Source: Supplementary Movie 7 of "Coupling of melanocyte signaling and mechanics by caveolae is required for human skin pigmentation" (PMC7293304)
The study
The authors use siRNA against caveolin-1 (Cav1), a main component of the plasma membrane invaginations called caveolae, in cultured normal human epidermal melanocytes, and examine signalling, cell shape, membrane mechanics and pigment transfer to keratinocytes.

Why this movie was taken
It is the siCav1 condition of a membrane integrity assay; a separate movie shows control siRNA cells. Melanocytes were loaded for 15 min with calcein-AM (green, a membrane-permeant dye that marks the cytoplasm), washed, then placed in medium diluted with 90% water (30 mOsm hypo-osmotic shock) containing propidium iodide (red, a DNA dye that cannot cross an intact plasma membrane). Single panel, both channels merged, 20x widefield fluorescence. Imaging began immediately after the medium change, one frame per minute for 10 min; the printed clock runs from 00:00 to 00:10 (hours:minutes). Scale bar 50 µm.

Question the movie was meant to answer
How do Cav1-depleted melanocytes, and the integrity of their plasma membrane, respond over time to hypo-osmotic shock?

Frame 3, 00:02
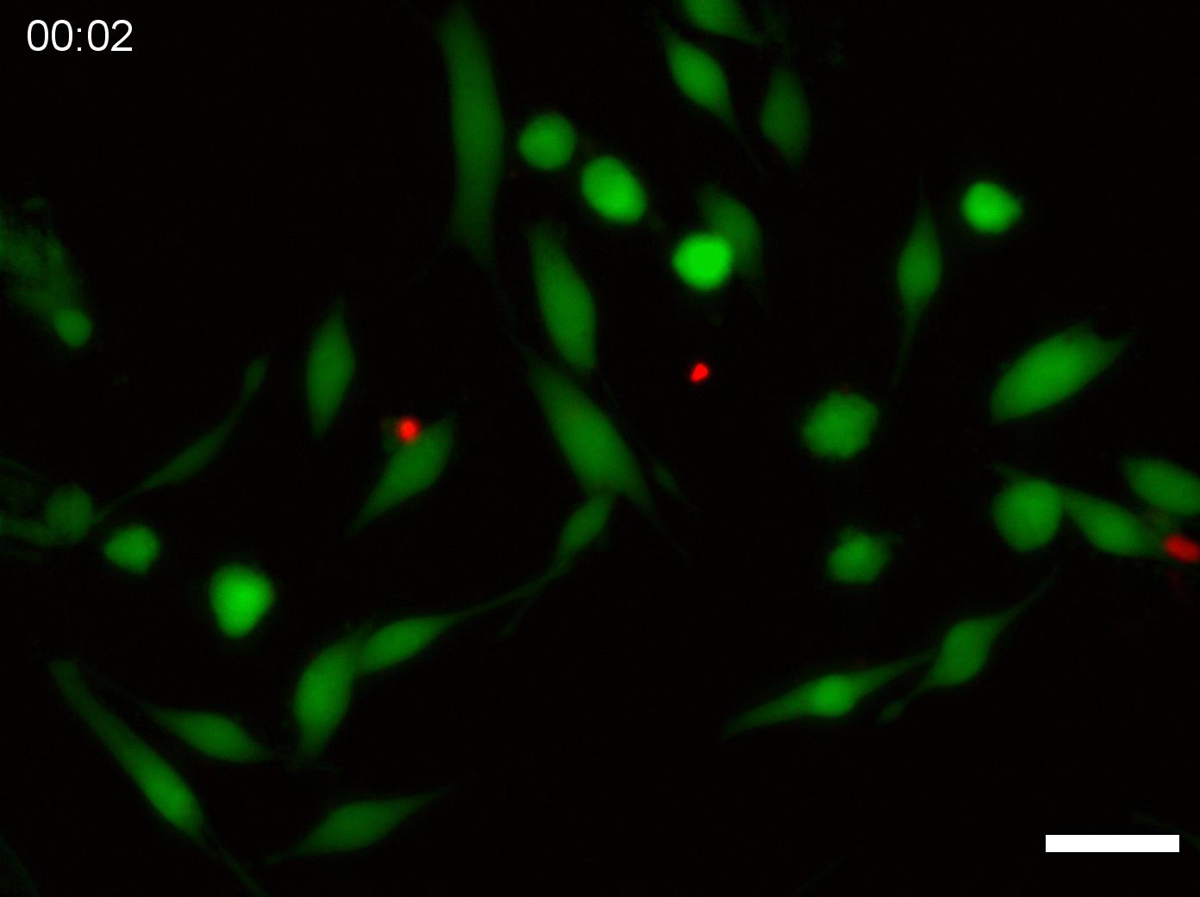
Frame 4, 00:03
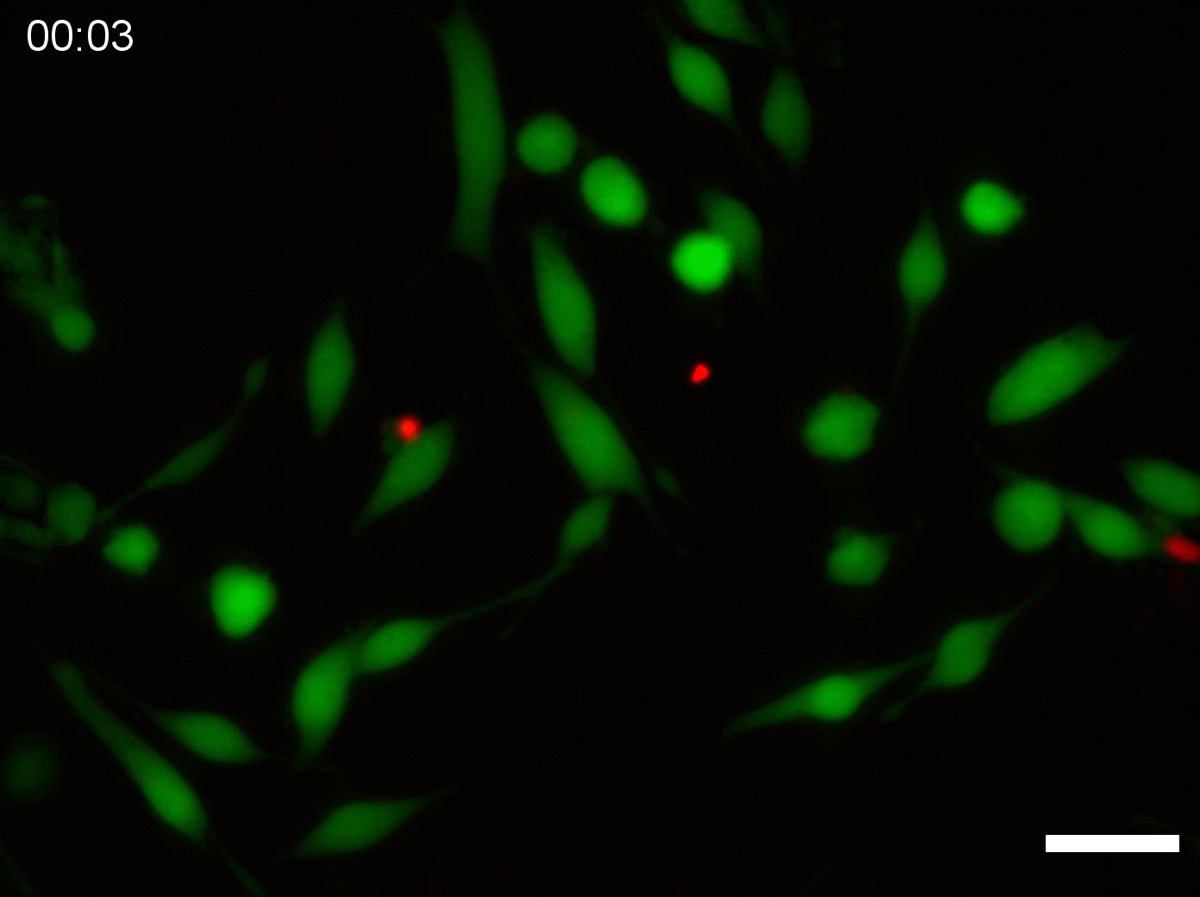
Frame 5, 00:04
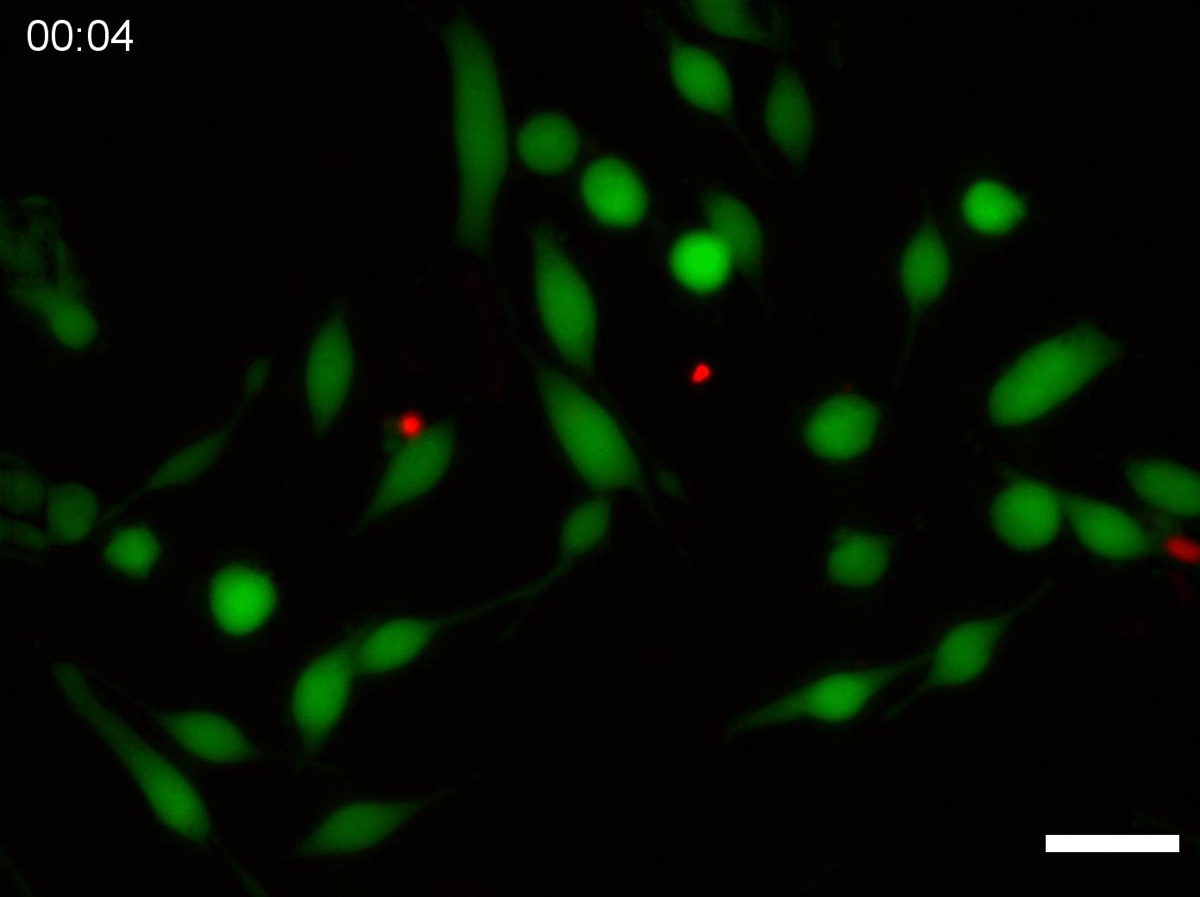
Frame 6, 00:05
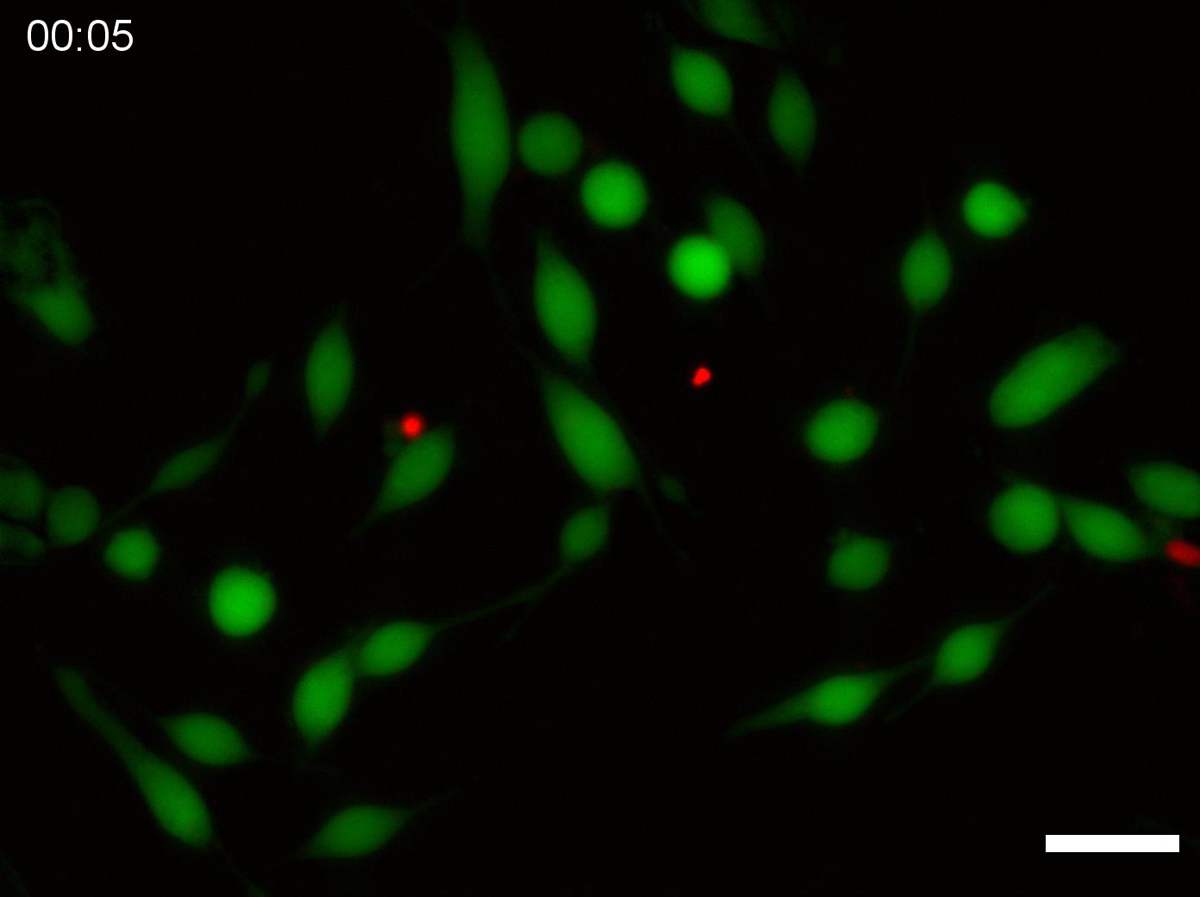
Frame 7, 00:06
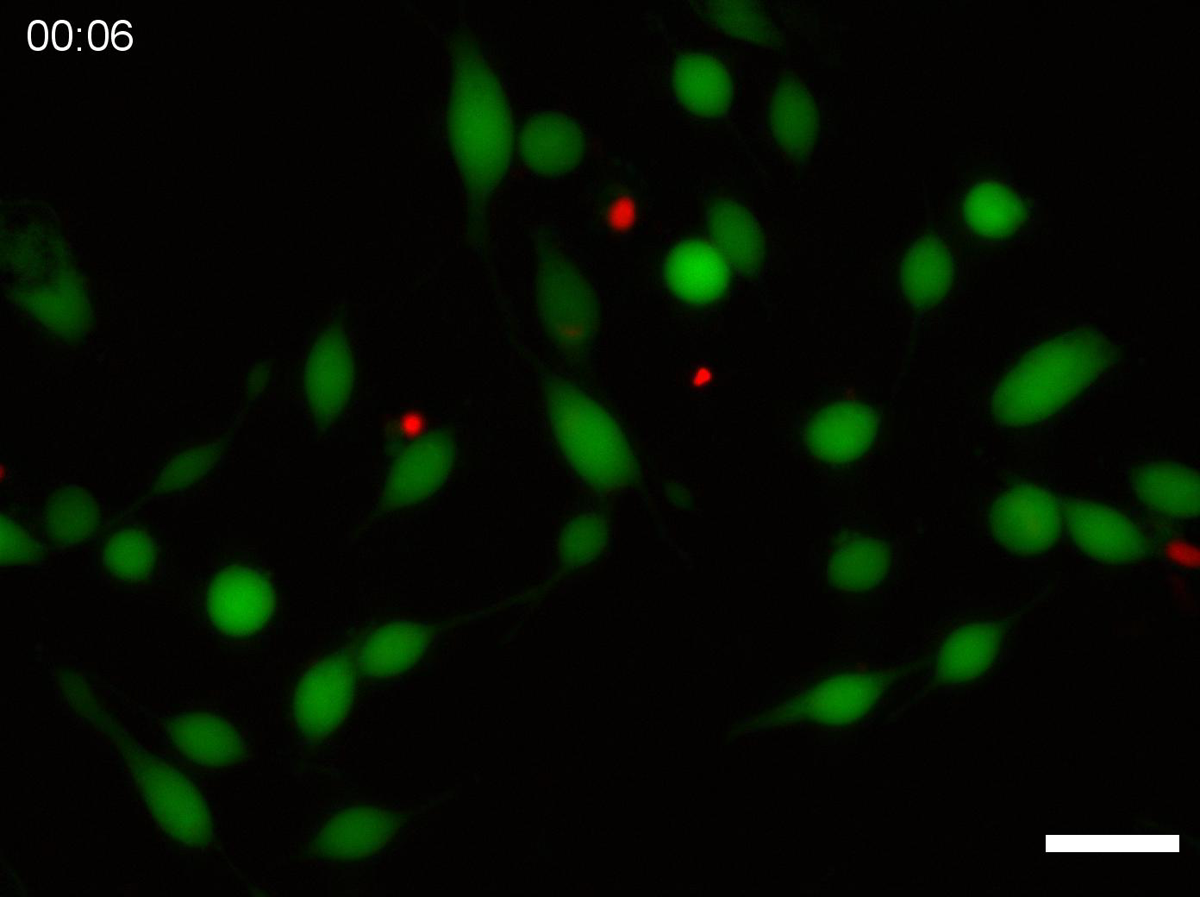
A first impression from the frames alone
Rupture is delayed and then comes in bursts, after most of the visible swelling is over. Seen: after one early rupture at 00:01, no clear failure occurs from 00:02 to 00:05. Failures then resume at 00:06, surge at 00:07-00:08, ease at 00:09 and surge again at 00:10, while cell outlines change little. Established: bilayers tolerate only a few percent of area strain, and held tension can break them after a variable delay. Inference: Cav1-depleted melanocytes may not lack the membrane for the first swelling. They may instead lack the ability to tolerate sustained load, for example because cortex-membrane attachment decays, a slower reserve runs out, or repair falls behind. That differs from a simple model in which a smaller reserve makes cells burst at a lower volume. The apparent second burst may be counting noise.

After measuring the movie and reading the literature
Cav1-depleted cells burst late, still slowly swelling
In one field of pigment cells lacking caveolin-1, only 1 of about 36 cells burst in the first five minutes in very dilute medium and about 22 burst in the next five, but most tracked cells were still slowly swelling or rounding up beforehand, and control cells show the same delay, only longer.

No tension, cortex or repair was measured, and there is one field per condition; what follows is about timing and 2D shape.

In the siCav1 field, about 36 melanocytes in 30 mOsm medium lose 1 cell by 00:05 and about 22 more by 00:10 (3, 5, 5, 2, 7 per minute). The delay is real: a constant hazard would give it about 2 times in 100,000, and calcein loss gives the same times. The second 'burst' is not established; a smooth rising hazard gives such a dip in about one run in seven.

The premise that visible swelling is mostly over is half right. Projected area is flat after two minutes, a median 86% of the final measured gain is made by 5 min, and in the last minute only 9 of 17 tracked bursters gained more than 2% volume. But it is not finished: 15 of 17 gained more than 5% after minute 1, and 16 of 17 gained volume or rounded by more than 2% in their last two minutes. Flat area hides rounding: median aspect ratio falls from 2.9 to 1.3. Load was therefore not shown to be held constant, and slow membrane fatigue is not needed.

Nor is fatigue excluded. Bursters were not the most swollen cells at risk, volume ratio before bursting ranged from 1.3 to 2.8, cells 16, 18 and 10 showed little or no late volume gain, and 8 of 9 survivors were still swelling too. One shared critical ratio is ruled out as far as 2D volumes allow; a limit particular to each cell is only inferred.

The control movie shows the same delay, longer: 4 of about 35 burst, none before 00:08. Delay is thus not a sign of Cav1 loss; in these two fields it is shorter without Cav1. Control cells also swelled less (1.33x against 1.87x at 5 min), a lead limited by unequal starting shapes and unreliable 2D volumes.

The source paper gives end-point bursting only, 50% against 74% (Fig. 3h,i, Supplementary Table 3); Supplementary Fig. 3f is the knockdown blot. The nearest known work, the same assay in myotubes, already reports mean burst times, 4.5 min against 2.1-2.7 in Cav3 mutants; in heart cells caveola disruption shortened time to lysis without significantly changing maximum volume. What remains is a melanocyte example of known behaviour. Faster imaging with confocal volume and tension, in both conditions, would decide between ramp and sustained load.

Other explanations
1) Failure under sustained load (cortex detachment, slow reserve or repair running out), the reader's idea: about 25% as main cause. For: swelling decelerates; bursting is not ranked by volume or surface ratio; cells 16, 18 and 10 burst with little or no late volume gain. Against: 16 of 17 bursters were still changing volume or shape, so load was not shown to be constant; control cells are delayed too, so the delay does not identify a Cav1 defect. Needs tension and 3D volume; not runnable here.

2) PI or mixing lag: about 5%. Against: calcein is lost in the same frame or about one later, and the 00:01 rupture is bright at once. A few cells (8, 10, 27, 29) show faint PI up to a minute before calcein loss, and control cell 15 is half-labelled at 00:10, so leak can be graded; this shifts times by about 1 min.

3) Two cell classes giving two bursts: under 5%. Against: round and spindle cells burst in both intervals; the dip is within counting noise.

4) Unequal starting health or shape of the two fields: may explain part of the siCtrl/siCav1 difference, not the delay. Nine of 26 tracked siCav1 cells began round against 2 of 18 control cells. A reviewer raised roundness; the authors report no difference in PI-positive cells at T=0.

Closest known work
Nearest: PMC6488599 (opened; human myotubes, Cav3 mutants and siCav3). Same: calcein/PI, 30 mOsm, 10 min, with percent burst AND mean time of bursting (WT 4.5, P28L 2.1, R26Q 2.7 min), so minutes-long delay shortened by caveola loss. Differs: muscle, Cav3, no per-cell volume in the passages read. Left as new: only the time course in one field each of siCtrl and siCav1 melanocytes, and that most tracked bursters were still swelling or rounding.

PMC2788708 (opened; rat ventricular myocytes, MBCD): time to lysis falls 14.2 to 10.5 min without significant change in maximum volume or area; swelling is faster. It already separates time from volume at rupture, read as reserve loss. Differs: drug, muscle, 5 mOsm.

PMC7750460 (opened; CHO): fast swelling for 2 min, then further change, with modelled time of the first tension pore; no caveola manipulation in passages read.

PMC9859760 (opened; MEFs): Cav1 without caveolae protects from hypo-osmotic rupture; survival, not kinetics in passages read.

PMC9040846 (abstract only): rupture kinetics of vesicles at constant tension, relevant to rival 1.

Five searches returned no other paper on melanocyte burst kinetics; that is a limited search.

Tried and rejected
Two-burst timing (within counting noise). A common critical V/V0 or S/S0 (ranges 1.3-2.8 and 1.07-2.0). V/V0, surface gain, rate of surface gain or aspect as predictors of the next cell to burst (mean ranks 0.42, 0.42, 0.42, 0.47), absolute volume 0.57. 'Swelling right up to the last minute': only 9 of 17 by >2%, so the earlier wording was narrowed to the last two minutes and to volume or rounding. Calcein (I/peak)^1.5 as size: agrees in direction for round cells, tracks area in spindles. Merged, border or failed tracks left out of volume statistics (main 19, 25, 29, 60; control 4, 5, 7, 13, 27); this leaves 17 of about 23 bursters. Dropping further doubtful control tracks (8, 9, 21, 25, 28) keeps the siCav1/siCtrl difference but shrinks it.

